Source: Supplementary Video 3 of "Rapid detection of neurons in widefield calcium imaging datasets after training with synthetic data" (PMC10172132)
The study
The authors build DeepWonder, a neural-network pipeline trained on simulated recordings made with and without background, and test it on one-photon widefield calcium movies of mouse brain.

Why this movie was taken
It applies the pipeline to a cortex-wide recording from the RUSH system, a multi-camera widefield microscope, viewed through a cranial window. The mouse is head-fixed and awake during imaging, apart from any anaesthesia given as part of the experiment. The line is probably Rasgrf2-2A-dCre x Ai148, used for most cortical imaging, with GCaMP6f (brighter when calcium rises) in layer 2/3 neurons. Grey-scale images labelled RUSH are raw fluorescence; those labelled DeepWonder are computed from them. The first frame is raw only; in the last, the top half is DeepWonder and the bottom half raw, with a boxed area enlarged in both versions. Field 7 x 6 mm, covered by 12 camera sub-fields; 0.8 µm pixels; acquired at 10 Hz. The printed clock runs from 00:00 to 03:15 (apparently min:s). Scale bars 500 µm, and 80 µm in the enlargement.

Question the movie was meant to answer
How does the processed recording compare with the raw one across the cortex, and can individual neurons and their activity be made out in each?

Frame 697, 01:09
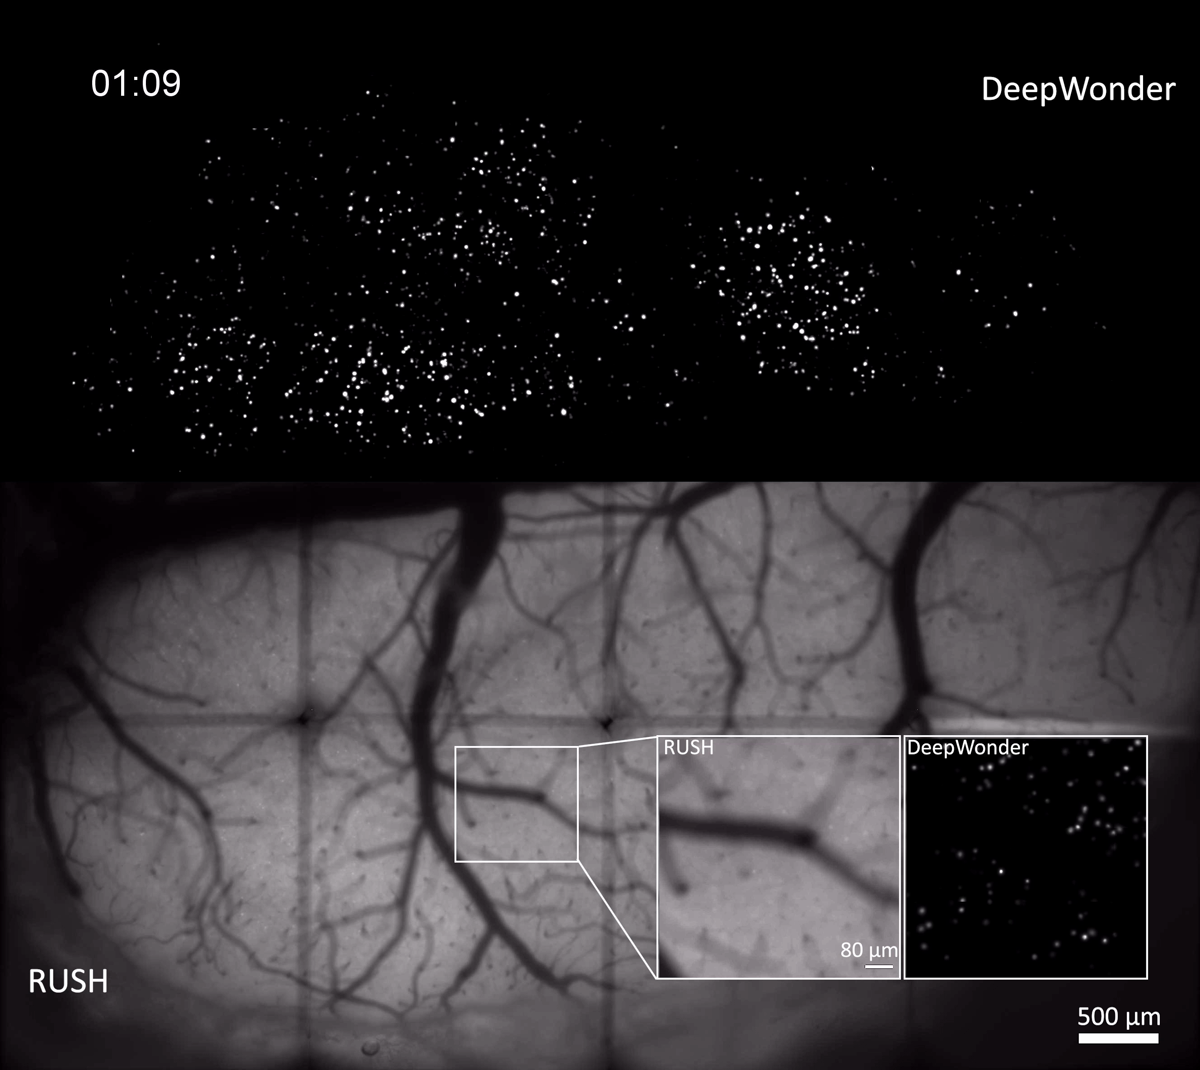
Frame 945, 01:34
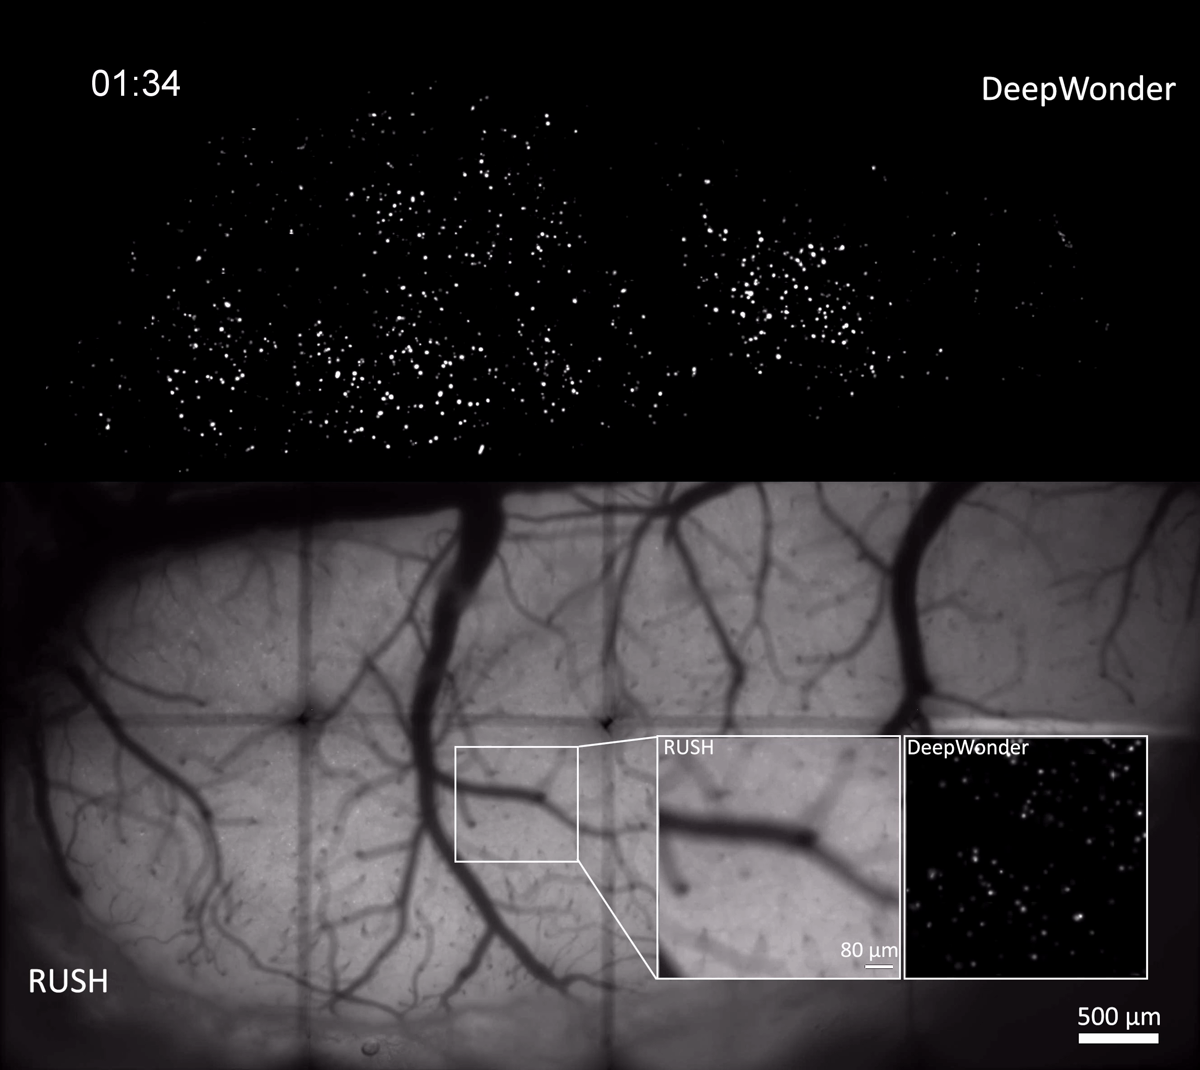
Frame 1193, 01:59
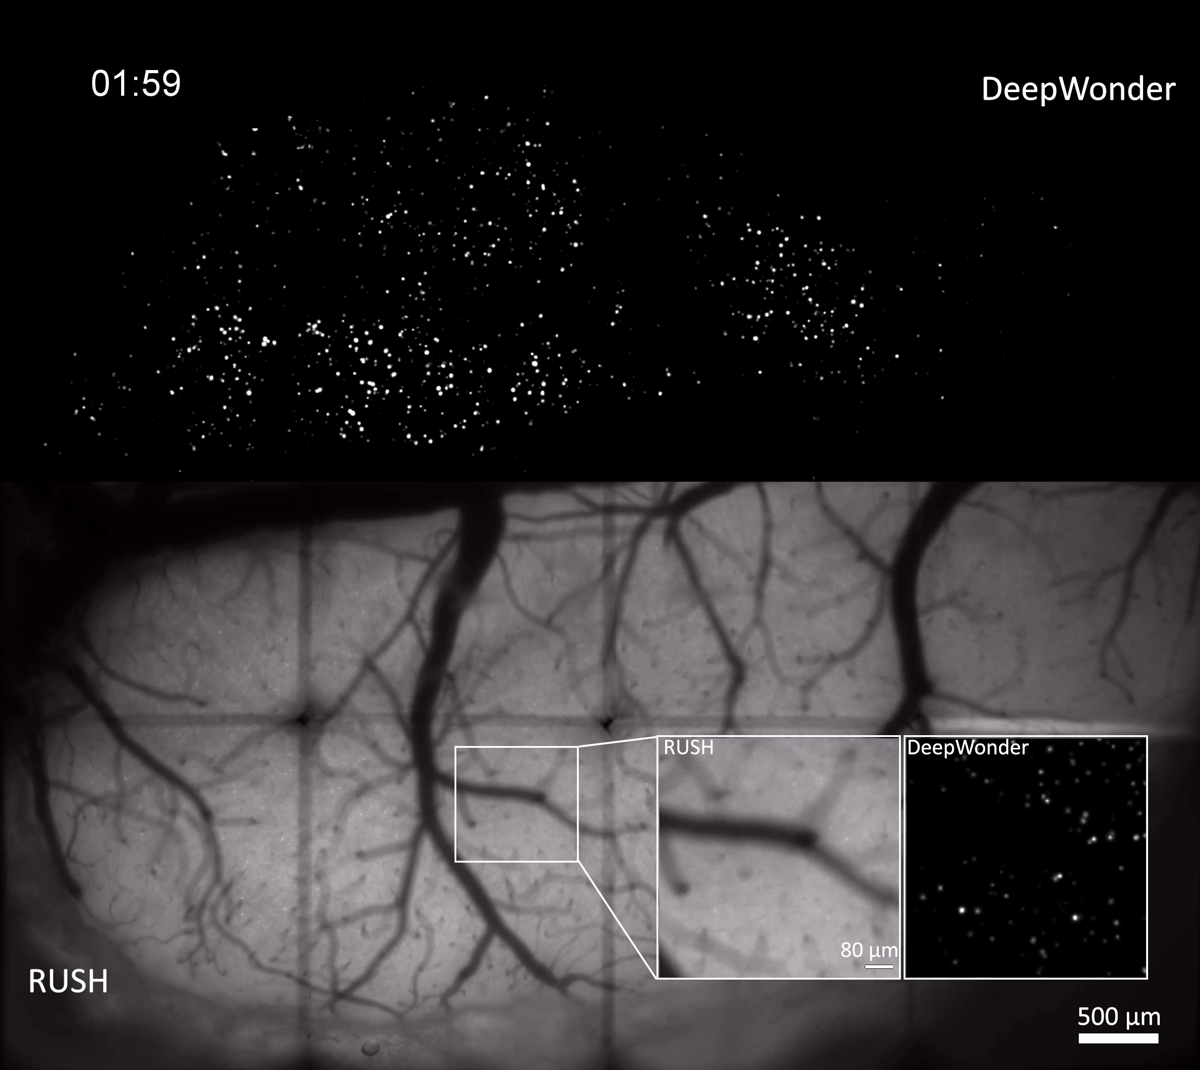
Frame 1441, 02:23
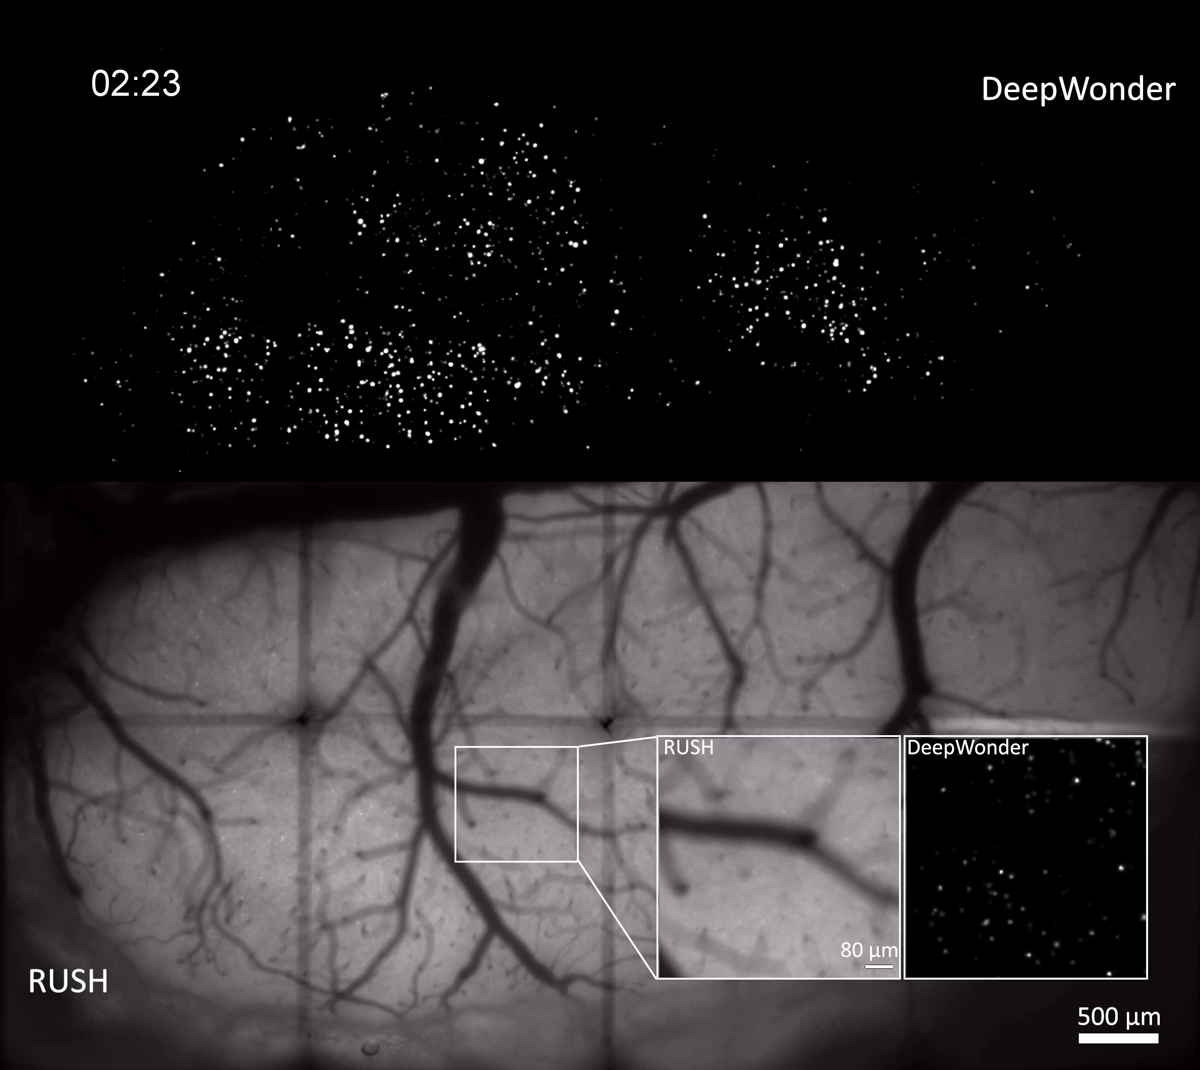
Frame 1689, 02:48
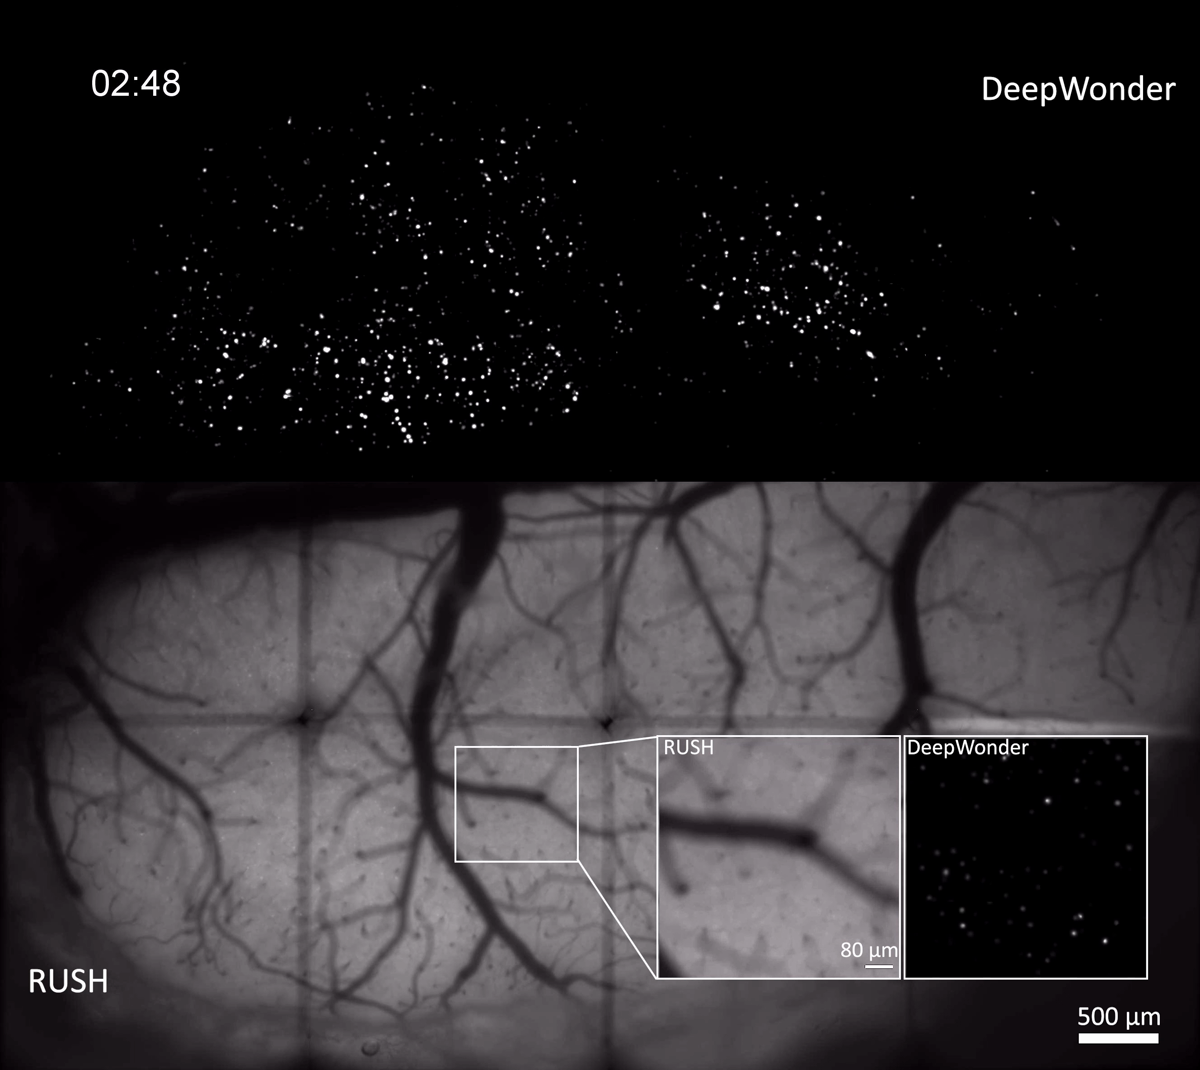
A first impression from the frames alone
Activity beside the midline sinus persists while lateral populations on both sides fade. Seen: from about 00:50 the sinus-side field loses only about a tenth of its brightness. The lateral field loses nearly half, and the group beyond the thick vein and the enlargement lose more than half. Raw glow falls by only about 2%, so uniform bleaching explains little. Inference: a slow change of behavioural state could quieten lateral sensory areas while midline areas keep working. The dull alternative is strong: cortex is curved, so a slow axial drift would defocus both lateral flanks and spare the midline, lowering processed somata without much change in mean glow.

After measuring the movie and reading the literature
Some cortical regions quieten while others stay active
In one mouse recorded once, neurons in front and side regions of both brain halves (roughly movement and body-touch areas) lost about 40% of their activity over some two and a half minutes, while rear and midline regions held steady and one rear-side region became busier; why was not recorded, and a small loss of focus is not fully excluded.

Two things limit this result. The first reader's rule, that lateral cortex fades on both sides, came out against the data. And the tests that would settle the cause (behaviour records, a calcium-insensitive channel, depth-resolved focus, a second animal) cannot be run on this movie.

What is seen is a regional fade. In the less crowded hemisphere, about 760 of 1,041 processed cells in the lateral-front, beyond-vein and far-front fields were dimmer late than early, with mean brightness falling to 0.54-0.56. Sinus-side, 54% of 817 were dimmer and the mean held at 0.93. Fading trends exceed slow noise; the sinus-side one does not. The enlargement in the other hemisphere fell to 0.46.

The crowded hemisphere is shown only raw after 00:50, but raw pixels carry cell signals: in the enlargement raw and processed traces of a cell correlate at 0.73, mismatched cells at 0.01. At soma positions taken from earlier processed frames, raw fluctuations rose 1.71-fold in the rear-lateral field, held in the rear-medial one, and fell to about 0.6 beyond the vein, in a frontal field near the sinus, and at the front. A second measure gave the same directions with smaller effects. So neither a medial-lateral nor a front-back rule fits; a patchwork of areas does. By eye against the authors' atlas map, fading parts are roughly motor and limb/trunk touch cortex, spared parts retrosplenial and posterior parietal/medial visual.

Focus is the main rival. For neural change: detected events in the enlargement halved (403 to 190) at 95% of their raw size, and silent-frame contrast stayed at 0.99. Against: event size is biased by the threshold, another baseline measure fell to 0.94 there and 0.86 at the far front, and fading spots shrank slightly. My blur control is in-plane and cannot exclude a depth shift that sharpens vessels while blurring somata. Bleaching and camera gain are unlikely; Video 2 shows a small processed-only decline.

I put a real neural change at 0.75. Its cause is untested: settling, falling arousal, recovery from earlier isoflurane and chance all remain. The clock fits real time, so the movie probably precedes the drug at minute five.

The source paper's Fig. 3d plots a similar pre-drug thinning of trunk-touch cortex, by eye, without comment in the passages read. Area-dependent state effects are known. What remains is narrow: in this session activity was not stationary before the drug, which could colour the latencies of Supp. Fig. 20.

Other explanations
1. Focus change of any kind: 0.15.
 - Curved-cortex drift defocusing both flanks predicts a fading rear-lateral field; it rises.
 - Tilt, or upward shift sharpening surface vessels while blurring deeper somata: not excluded. For: enlargement vessel edges end at 1.05-1.07 as soma contrast falls to 0.86; soma baseline contrast falls at the far front (0.86 [0.74-0.98]), beyond the vein (0.82, CI 0.41-0.92), x760-905 (0.94 [0.87-0.99]) and x600-760 (0.96 [0.92-0.99]), but is 0.97-1.00 at the rear; far-front vessel edges 0.95-0.98; vessel contrast dips to 0.92-0.95 mid-movie in some fields; fading spots shrink while sinus-side ones do not. Against: silent-frame contrast 0.99; vessel dip out of step with the soma fall; other frontal vessel edges 0.99-1.00. The blur control (0.54 of vessel edge at matching soma loss) is in-plane and cannot test depth.
2. Processing or display: 0.05. Raw agrees, gain fairly steady; mild processed-only decline in Video 2.
3. Bleaching: 0.02. Glow loss is small and similar everywhere; one field rises.
4. Other: 0.03.
5. Isoflurane during the movie: 0.05 (within the 0.75). Paper gives minute 5; fourfold time compression would make decay about 3.6 s.
6. Wearing-off of earlier isoflurane 0.15 and chance wandering 0.15 (within the 0.75); not separable here.

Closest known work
Nearest: PMC10172132 (source, opened): same recording type and probably the same session; Fig. 3d already plots the pre-drug thinning. Left as new: describing it, the raw-data check, and the rise in one rear-lateral field.
PMC5883328 (opened by passages): arousal effects differ by area in awake mice, Rasgrf2 line included. Differs: voltage imaging with running and pupil measured; barrel cortex tends to correlate negatively with running, so falling arousal would not predict every somatosensory fade.
PMC10120783 (opened by passages): S1 nodes most active in steady walking relative to rest. Differs: bulk signal, behavioural epochs.
PMC11116703 (opened by passages): retrosplenial components dominate in deeper isoflurane, sensory and motor when awake. Differs: drug levels, bulk co-activation; if anything, wearing-off predicts the opposite direction.
PMC11136495 (opened by passages): single cells, walk-active and low-arousal groups. Differs: no minutes-long regional fade in the passages read.

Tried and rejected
Simple medial-lateral rule: rejected by the crowded hemisphere. Purely front-to-back rule, my first reading: too strong, because at one front-back level the upper hemisphere splits 1.09 medial vs 0.60 lateral. Time-compressed movie: unlikely. Camera seam: seam at y about 356, change at about 290. Regression to the mean: brightness-matched cells still differ (0.95 vs 0.58-0.66 in bright vein and lateral-front cells). Final dip near frames 1880-1940: fading survives its exclusion. Figures were not in the sandbox, so Fig. 3d was not digitised.

